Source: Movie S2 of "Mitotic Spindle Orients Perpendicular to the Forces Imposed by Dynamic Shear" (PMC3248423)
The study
The authors hold mitotic cells, harvested by shake-off, between two flat parallel glass plates about 10 µm apart and slide one plate back and forth to apply oscillating shear. They ask how this affects cell shape, the mitotic spindle and division.

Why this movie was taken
It tests the response to a change in force direction. Human RPE1 epithelial cells (hTERT-immortalised) are first strained along the horizontal direction of the image; the strain direction is then switched in one step by 90 degrees. The related figure uses 0.3 Hz, 100% strain and a switch after about 8 to 10 min; the caption does not give these values for this movie, nor the switch time on its clock. No drug is mentioned. Single-panel phase contrast (10X objective), no fluorescent marker; the bright rim marks the edge of a round cell. The printed clock reads 00:00 to 01:00, apparently hours:minutes; stated duration 1 h 5 min, 67 frames. No scale bar is given.

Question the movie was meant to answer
Do cell shape and spindle orientation change after the strain direction is switched, and if so, how and when?

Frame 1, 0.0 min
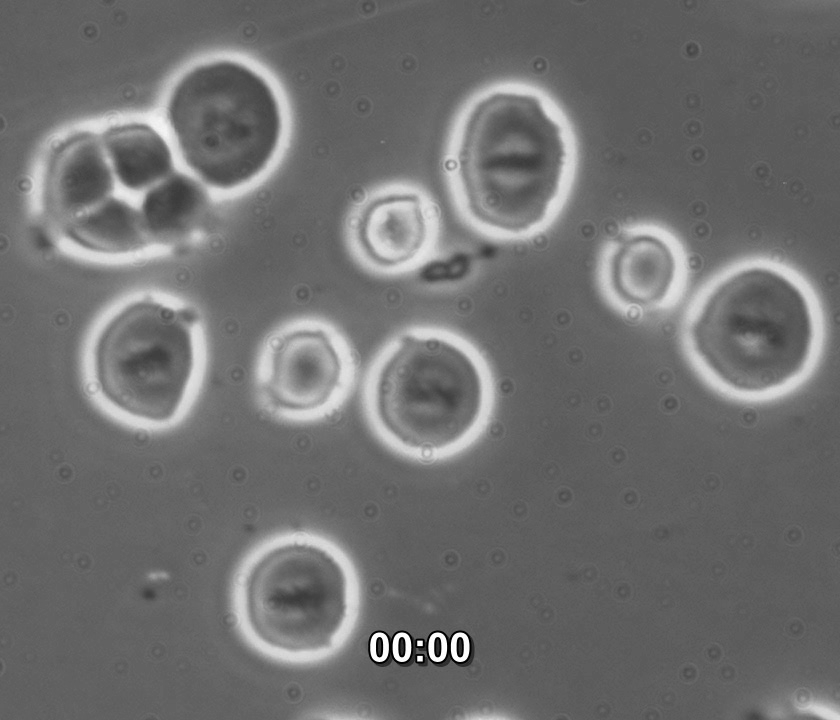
These are mitotic RPE1 cells, rounded up by a stiff, contractile actomyosin cortex and internal pressure, and held between two plates whose oscillation shears them. In each metaphase cell, microtubules hold the chromosomes in a plate across the middle of the spindle, so the spindle axis runs perpendicular to the plate. In other work, astral microtubules and cortical dynein turn the spindle according to cortical cues and cell shape, and the spindle axis then sets the division plane. Switching the strain by 90 degrees tests whether the cortex and spindle keep reading force direction or are fixed by their first orientation.

Five cells are already at or near metaphase: phase-dense chromosomes form a bar in the tallest cell and in four others. All five bars lie within about 20 degrees of the first strain direction, putting those spindles across it. The tallest cell is elongated across the strain (about 1.35 times longer than wide), and the leftmost single cell less so (about 1.2); the others are nearly round. One frame cannot show that strain caused this, but shear in other work makes RPE1 spindles lie, and cells elongate, across the strain (PMC4169662).

The large cell beside the four-cell cluster shows scattered dark spots and no plate. Since shake-off selects rounded mitotic cells, these are probably chromosomes not yet aligned (prometaphase), though nucleoli cannot be excluded. The small, bright-centred cells show no plate; they may be non-mitotic or unhealthy.

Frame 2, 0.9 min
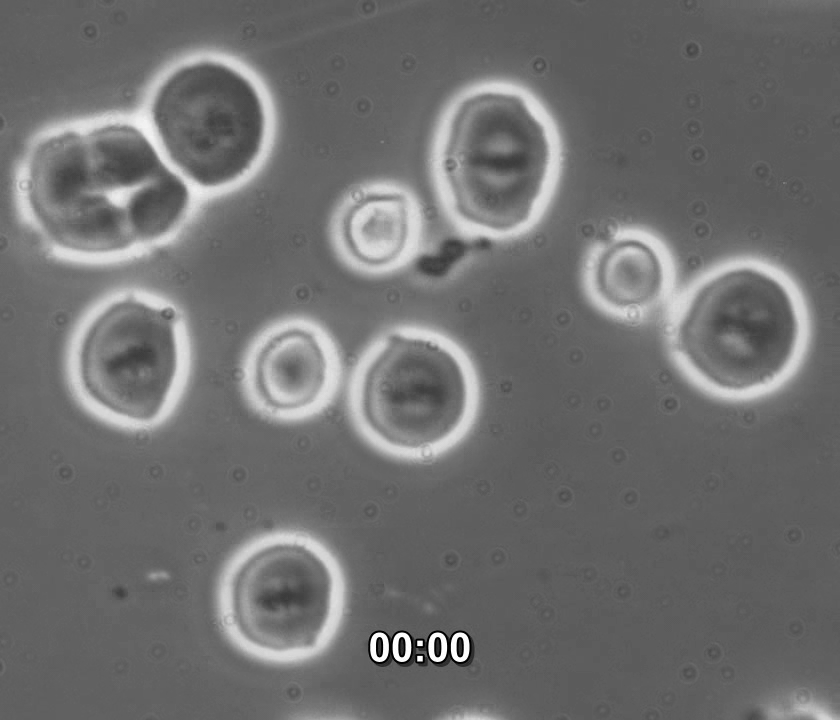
The metaphase cells keep their spindle orientation as the plate carries them sideways. Nearly all of them are displaced together, by a similar amount and along the first strain axis, with no measurable shift across it. This is passive transport by the moving plate, probably captured at a different phase of the stroke, not migration. If the related figure's 0.3 Hz applies here, roughly 18 cycles passed between these frames; at the 30 mHz quoted for the companion movie it would be about two.

The tallest cell still holds its chromosome plate along the strain direction and remains equally elongated across it, and the lowest and leftmost cells' plates also keep their direction. These spindles therefore held their axes, as expected if microtubule and cortical forces are balanced. The lower middle cell's bar looks clearer, but a small tilt or focus change could explain that. No plate has split, so no anaphase has begun.

In the four-cell cluster, the internal borders blur and the central gap changes shape, probably because shear tilts these loosely packed cells; one frame cannot show whether this lasts.

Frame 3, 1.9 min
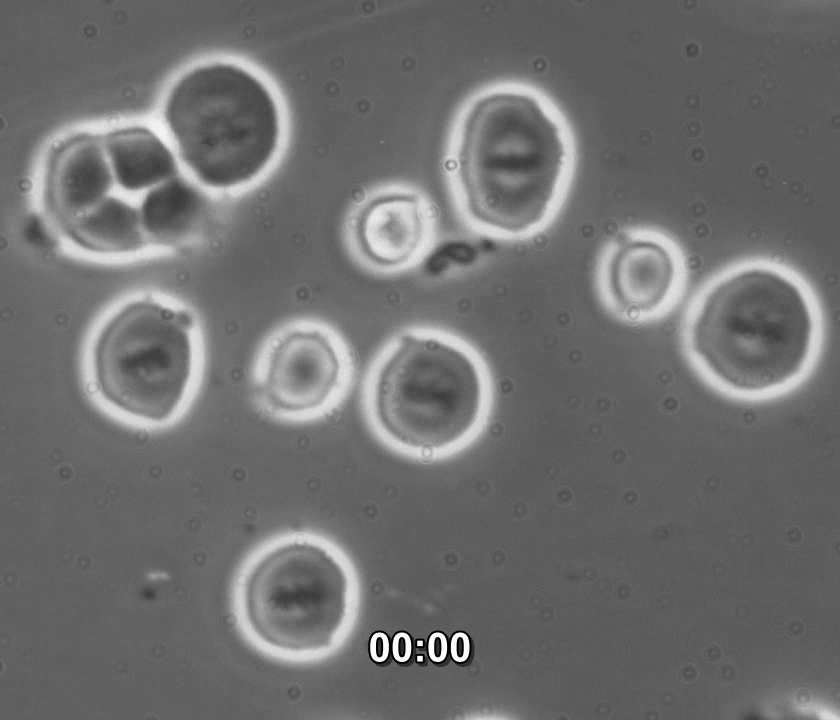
The metaphase spindles are still holding, with no plate splitting into anaphase. The tallest cell keeps both its elongation and its chromosome plate along the strain direction, and the lowest and leftmost cells' plates also hold. The lower middle cell's plate wobbles by about 10 to 15 degrees from one frame to the next without a trend. Astral pulling could be rocking this spindle, but shear tilting the cell would look similar, so this is not evidence of reorientation. Cell shapes also match the first frame closely, so being caught at a different point of the stroke does not by itself visibly alter the cortex.

The large cell beside the cluster now shows its dark spots strung into a faint, uneven band. This supports prometaphase, with chromosomes being gathered toward the spindle equator by kinetochore microtubules and motors.

In the four-cell cluster the borders and central gap are sharp again, so the earlier blurring was reversible, as expected if shear briefly tilted or defocused these cells. Nearly all cells shift back together along the strain axis, consistent with passive carriage at another stroke phase.

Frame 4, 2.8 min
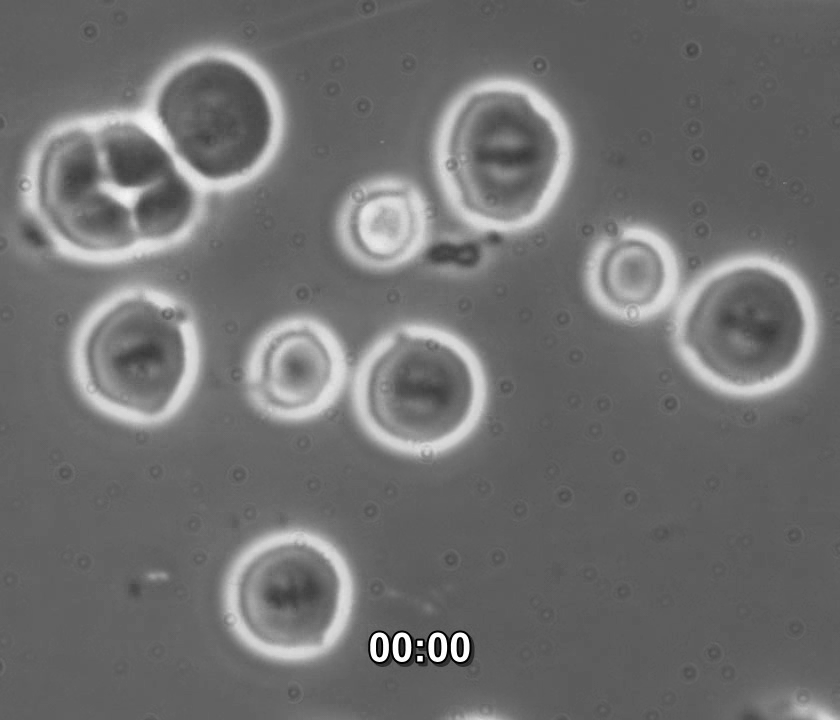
The cells begin to lose their first shape axis, which suggests that the force direction has just been switched. The tallest cell becomes wider and shorter, its elongation falling from about 1.37 to 1.21, and the other four metaphase cells change the same way: each shortens across the first strain, and nearly all widen along it. Their shapes were steady over the preceding frames although the plate stood at different points of its stroke, so elastic deformation at one stroke phase is an unlikely cause. The cells also shift for the first time across the original strain axis, by a few per cent of their diameter. The switch therefore probably falls between 1.9 and 2.8 min.

The cortex responds before the spindle. All five chromosome plates still lie near the first strain direction and none has split, so the spindles have not yet followed. Actomyosin remodelling or passive cortical flow under the new load could both produce this early rounding.

The large cell beside the cluster loses its faint band and again shows diffuse dark spots; its chromosomes may be unaligned or merely out of focus.

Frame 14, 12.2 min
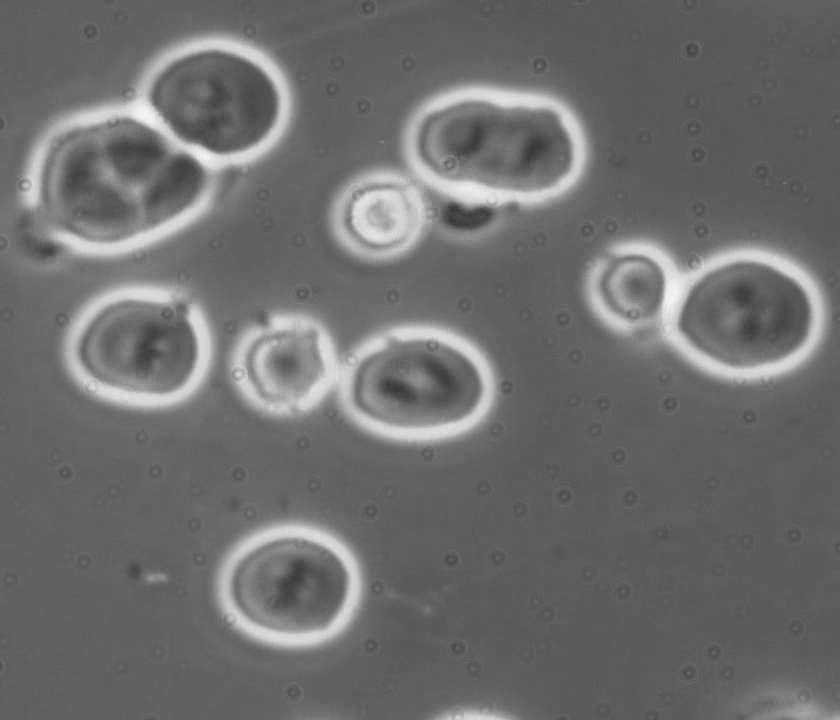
The cells have read the new force direction, first in shape and then in the spindle. The plate now carries them only along the perpendicular axis, and the large cells lengthen across it. Cells that were nearly round point their long axis across the new strain within two to three minutes, while their plates have barely moved; the tallest cell rounds up and then lengthens along its former short axis. These shapes persist at different stroke phases, so the cortex has been reset rather than elastically deflected; actomyosin remodelling is likely.

The spindles then turn progressively. The tallest cell's plate swings at about 10 degrees per minute, to nearly 60 degrees by 7.5 min; the leftmost cell's passes halfway by about 6 min and the lowest cell's by about 9 min. By 12.2 min those two stand about 70 and 60 degrees from the first strain. Marks on both outlines stay in place meanwhile, so the spindle turns inside the cell and the cell is not rolling. Astral microtubules pulled by cortical dynein could do this. Shape leading the spindle fits shape guidance but does not exclude cortical force cues.

Two cells enter anaphase before their plates finish turning. The tallest begins splitting its chromosomes at about 9 min, still some 30 degrees short, yet separates them nearly along its new long axis and starts to indent. The lower middle cell follows at about 11 min, its masses oblique.

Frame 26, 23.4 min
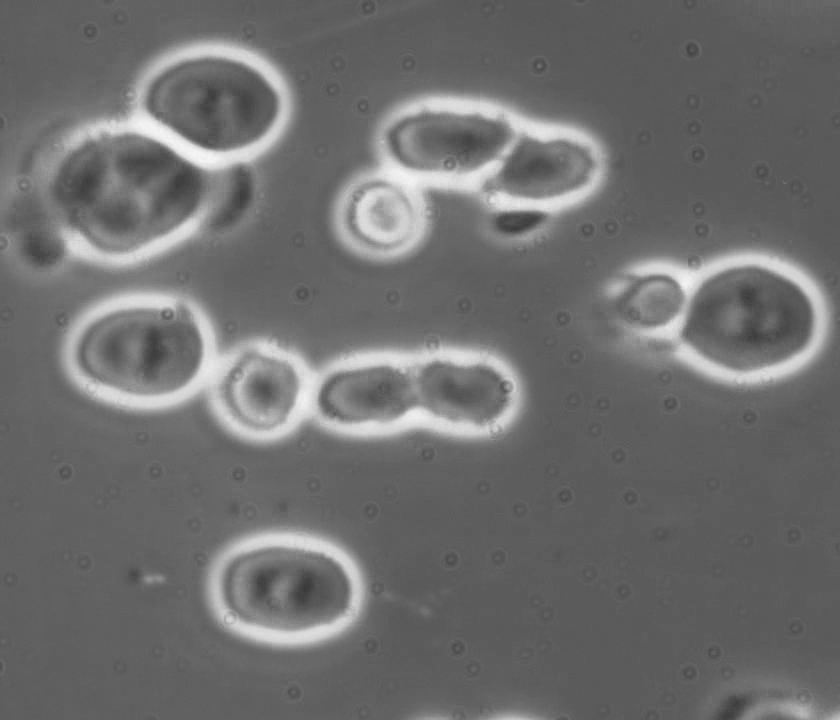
The cells now turn the reset axis into a division plane. The formerly tallest cell has cleaved into two daughters, still pressed together, set mainly across the new strain but somewhat offset. The lower middle cell has also furrowed deeply, and its daughters lie almost in line across the strain. The line between its separating chromosomes had stayed about 12 to 16 degrees off that direction during anaphase and early furrowing, and swung into line only as the furrow closed. This late turn favours shear or the cortex turning the furrowed pair over spindle rotation inside one cell, though neither is shown directly.

The lowest cell lengthens further, its plate turning to about 70 degrees from its first direction, and the plate has just split into two masses along the long axis, so anaphase follows reorientation here. Presumably the spindle checkpoint was satisfied, letting APC/C trigger cohesin cleavage. The leftmost cell is also longer but still holds its plate along the strain, so timing differs between cells while orientation agrees. The rightmost large cell's plate has turned more slowly and also remains unsplit.

Phase-dark flaps that change shape beside the four-cell cluster could be blebs or thin lamellae from cells beginning to spread. The small cell beside the rightmost one puts out a similar dark margin.

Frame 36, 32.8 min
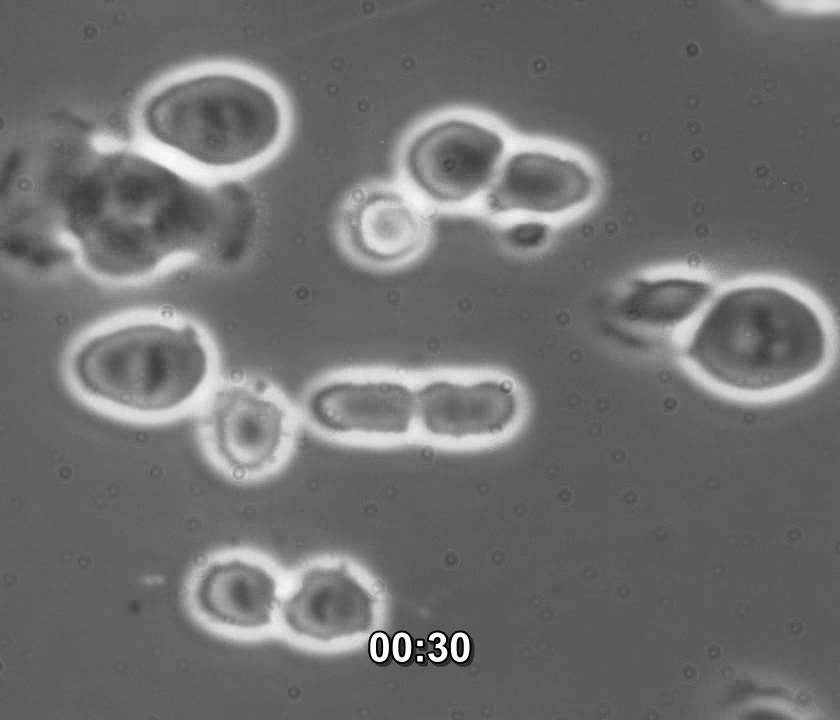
The lowest cell has turned its reoriented spindle axis into a division. Only separating chromosome masses at 23.4 min, it is now two rounded daughters side by side across the new strain. A RhoA-driven actomyosin ring, positioned by the anaphase spindle, presumably pinched it. The daughters' bumpy edges suggest cortical blebbing.

The lower middle pair's furrow has closed to a thin straight border, with both daughters still elongated across the strain, so its corrected axis held. In the formerly tallest cell's pair, one daughter has rounded up while the other remains oblong; the pair stays slightly offset.

The leftmost cell still holds an unsplit plate along the strain, so reorientation alone does not trigger anaphase; its checkpoint may remain unsatisfied.

The four-cell cluster has lost much of its bright rim while ragged, phase-dark sheets extend outward, favouring spreading over simple blebbing; it still rides the full plate stroke, so it is not held by the stationary glass. The small cell beside the rightmost large cell darkens, lengthens and now moves only about a third as far as its neighbours with each shift of the plate. It is therefore probably gripping the stationary glass as it spreads.

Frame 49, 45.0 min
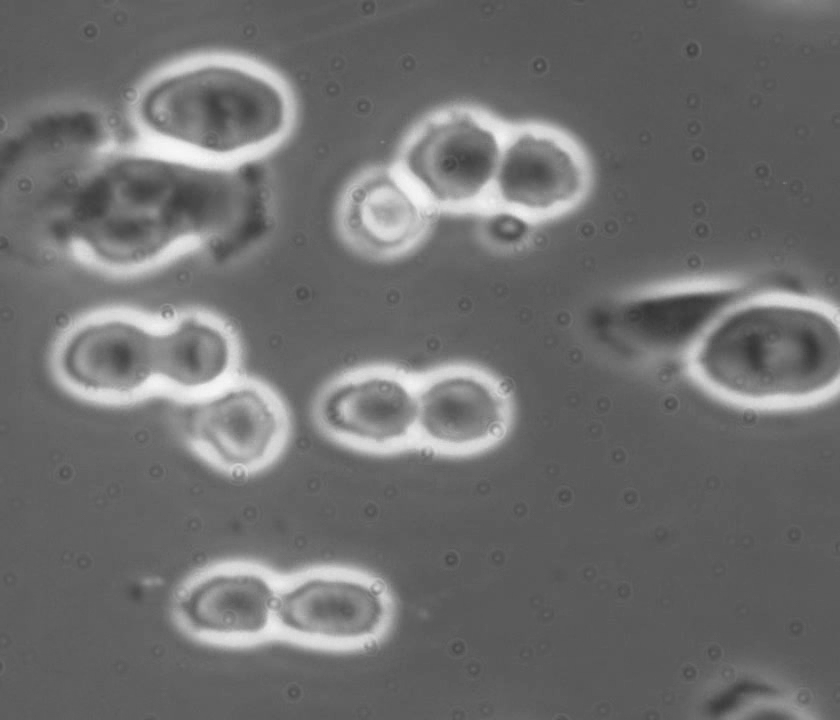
The remaining late-dividing cells now carry the reoriented axis into anaphase. The leftmost cell, whose plate was intact at 32.8 min, began to split it at about 37 min, has separated two chromosome masses across the new strain, and is being pinched by a furrow between them. The furrow deepens within a few minutes, as expected for a contracting actomyosin ring. The cell had held its metaphase axis for many minutes, so the delay probably reflects checkpoint timing rather than a failure to read the strain.

The rightmost large cell has lengthened across the strain, and its chromosomes form two parallel masses that have moved apart along that axis since about 42 min: it is in anaphase. The large cell beside the cluster stays elongated, with a ragged dark band across its middle and a second dark patch beside it, probably a metaphase-like plate with some chromosomes unaligned; it has not split.

The lowest pair's daughters have smoothed and lengthened across the strain, so blebbing there was temporary; the upper pair's have become rounder and bumpier. The cluster's dark, curved margins resemble ruffling lamellipodia. The small cell beside the rightmost one has stretched into a flat, tapered shape and has almost stopped moving while its neighbours still swing with the plate, so it has probably anchored to the stationary glass.

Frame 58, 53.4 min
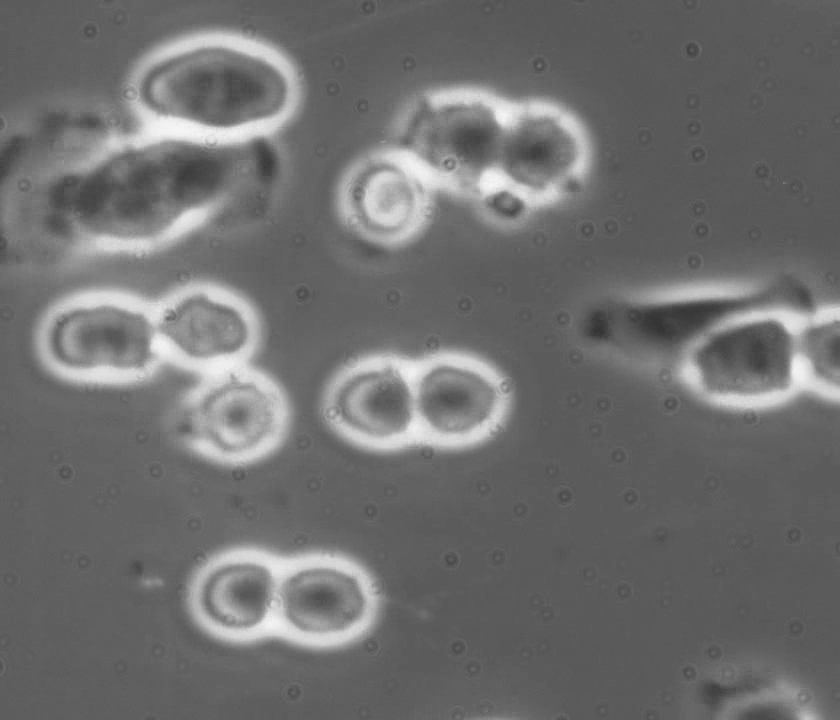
Two more dividing cells complete their ingression, fixing the reoriented spindle axis as a division axis. The rightmost large cell, with only separated chromosome masses at 45.0 min, is furrowed within about six minutes and is now two daughters side by side across the strain. The leftmost cell's furrow has also closed to a narrow neck. Phase contrast cannot show whether abscission, the final membrane cut, has happened.

The lowest pair shortens steadily as its daughters round against each other, so their earlier stretch has partly relaxed; declining spindle elongation forces and cortical tension are probable causes. The pair's axis nevertheless holds.

The upper pair loses its even bright rim and gains ragged, phase-dark edges, probably moving from blebbing toward spreading as mitotic rounding is reversed. The cluster flattens further in the same way.

The large cell beside the cluster stays elongated across the strain. Its mid-cell band has just become diffuse, with a paler stripe between two faint masses, so its chromosomes may be starting to separate, though no clear split is visible yet. It is a delayed mitotic cell rather than one that ignored the strain.

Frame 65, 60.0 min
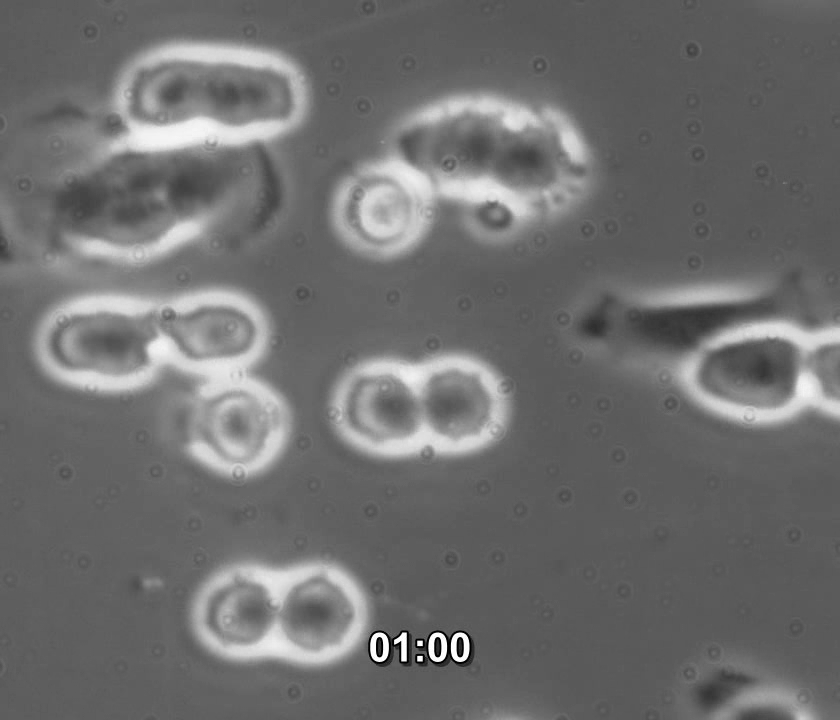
The large cell beside the cluster finally enters anaphase, on the reoriented axis. Its central band was diffuse at 53.4 min; within about two minutes it holds two chromosome masses set across the new strain, and by 60 min it is longer, with a shallow indentation midway, probably an early furrow. Spindle elongation and cortical relaxation at the poles probably lengthen it. Its delay fits a cell that started in prometaphase and needed longer to align its chromosomes before the checkpoint released them.

The divided pairs keep their axes while the plate goes on oscillating in the switched direction. The leftmost pair stays narrowly necked, with one daughter tapering toward the neck, while the lowest pair stays short and rounded.

In the upper pair, the rim breaks into beads, the cleft between daughters fades and two dark masses remain. The daughters are probably blebbing and flattening against each other as they exit mitosis; furrow regression is less likely but cannot be excluded here.

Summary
A stiff, rounded mitotic cortex takes up the plates' shear. Spindle forces, probably dynein pulling on astral microtubules, then position the division axis. From 0 to 1.9 min, five chromosome plates lay along the first strain, so those spindles lay across it; the tallest cell, and more weakly the leftmost, were elongated across it. The strain was switched between 1.9 and 2.8 min: from then on the cells oscillate only along the perpendicular axis. All five metaphase cells began to shorten across the first strain by 2.8 min, then lengthened across the new one, and their spindles followed over the next several minutes.

The cells then divided at different times on this reset axis. The tallest began anaphase at about 9 min and the lower middle cell at about 11 min; both had cleaved by 23.4 min. The lowest split its chromosomes at about 23 min and was two daughters by 32.8 min. The leftmost entered anaphase at about 37 min, the rightmost at about 42 min and the cell beside the cluster at about 55 min, indenting by 60 min. Meanwhile the four-cell cluster and a small cell spread. Times follow the labels; the printed clock reaches 00:30 at 28.1 min and 01:00 at 56.2 min, so clock times are about 7% later.

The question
Yes: cell shape and spindle orientation both change after the switch, and the axis is carried into division in all six large cells. Before anaphase the plates turn by roughly 55 to 80 degrees, and the divisions lie across the new strain, usually within about 20 degrees.

How and when: shape leads. Rounding of the old axis is visible within a minute of the switch, and nearly round cells point their long axis across the new strain by about 4 to 5 min. Plates begin to turn at about 4 to 5 min in the tallest and leftmost cells, at 5 to 10 degrees per minute. They pass halfway between about 5.5 and 9.5 min and are mostly turned by 12 to 13 min; the rightmost is slower. Outline marks stay put, so spindles turn inside cells.

The lead in shape fits guidance by cell shape but does not prove it, and cortical and motor molecules are unlabelled. The companion movie, with one unswitched strain direction, shows most cells dividing across the strain; neither movie has an unsheared control. In other work RPE1 spindles and cells also orient across shear (PMC4169662).

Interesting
1. Anaphase onset is spread over more than 40 min and is not gated by alignment: the tallest cell enters anaphase with its plate still about 30 degrees short, while the leftmost holds an aligned plate for over 20 min. Confinement or shear may prolong checkpoint signalling, or the cells may simply have been harvested at different stages. The stagger is certain, its cause is not. Mad2 and cyclin B reporters, with confined unsheared controls and an MPS1 inhibitor, would test this.

2. The lower middle cell separates its chromosomes 12 to 16 degrees off the cross-strain axis, and its daughters swing into line only as the furrow closes. Orientation thus stays correctable after anaphase onset, probably because shear or the cortex turns the furrowed pair. Sure of the turn, unsure of its cause. Labelled spindle poles and cortical landmarks, with dynein inhibited or shear stopped at anaphase, would separate these.

3. The small cell beside the rightmost one puts out a dark margin from about 20 min, moves only about a third as far as its neighbours by 25 to 31 min, and is almost still after about 36 min, although neighbours keep their full stroke. It has therefore decoupled from the moving plate, probably by anchoring to the stationary glass. The spreading cluster still rides the full stroke, so any grip it has is more likely on the moving plate. Sure of the decoupling, unsure of the attachment. A focal adhesion marker and focus on each glass surface would test it.

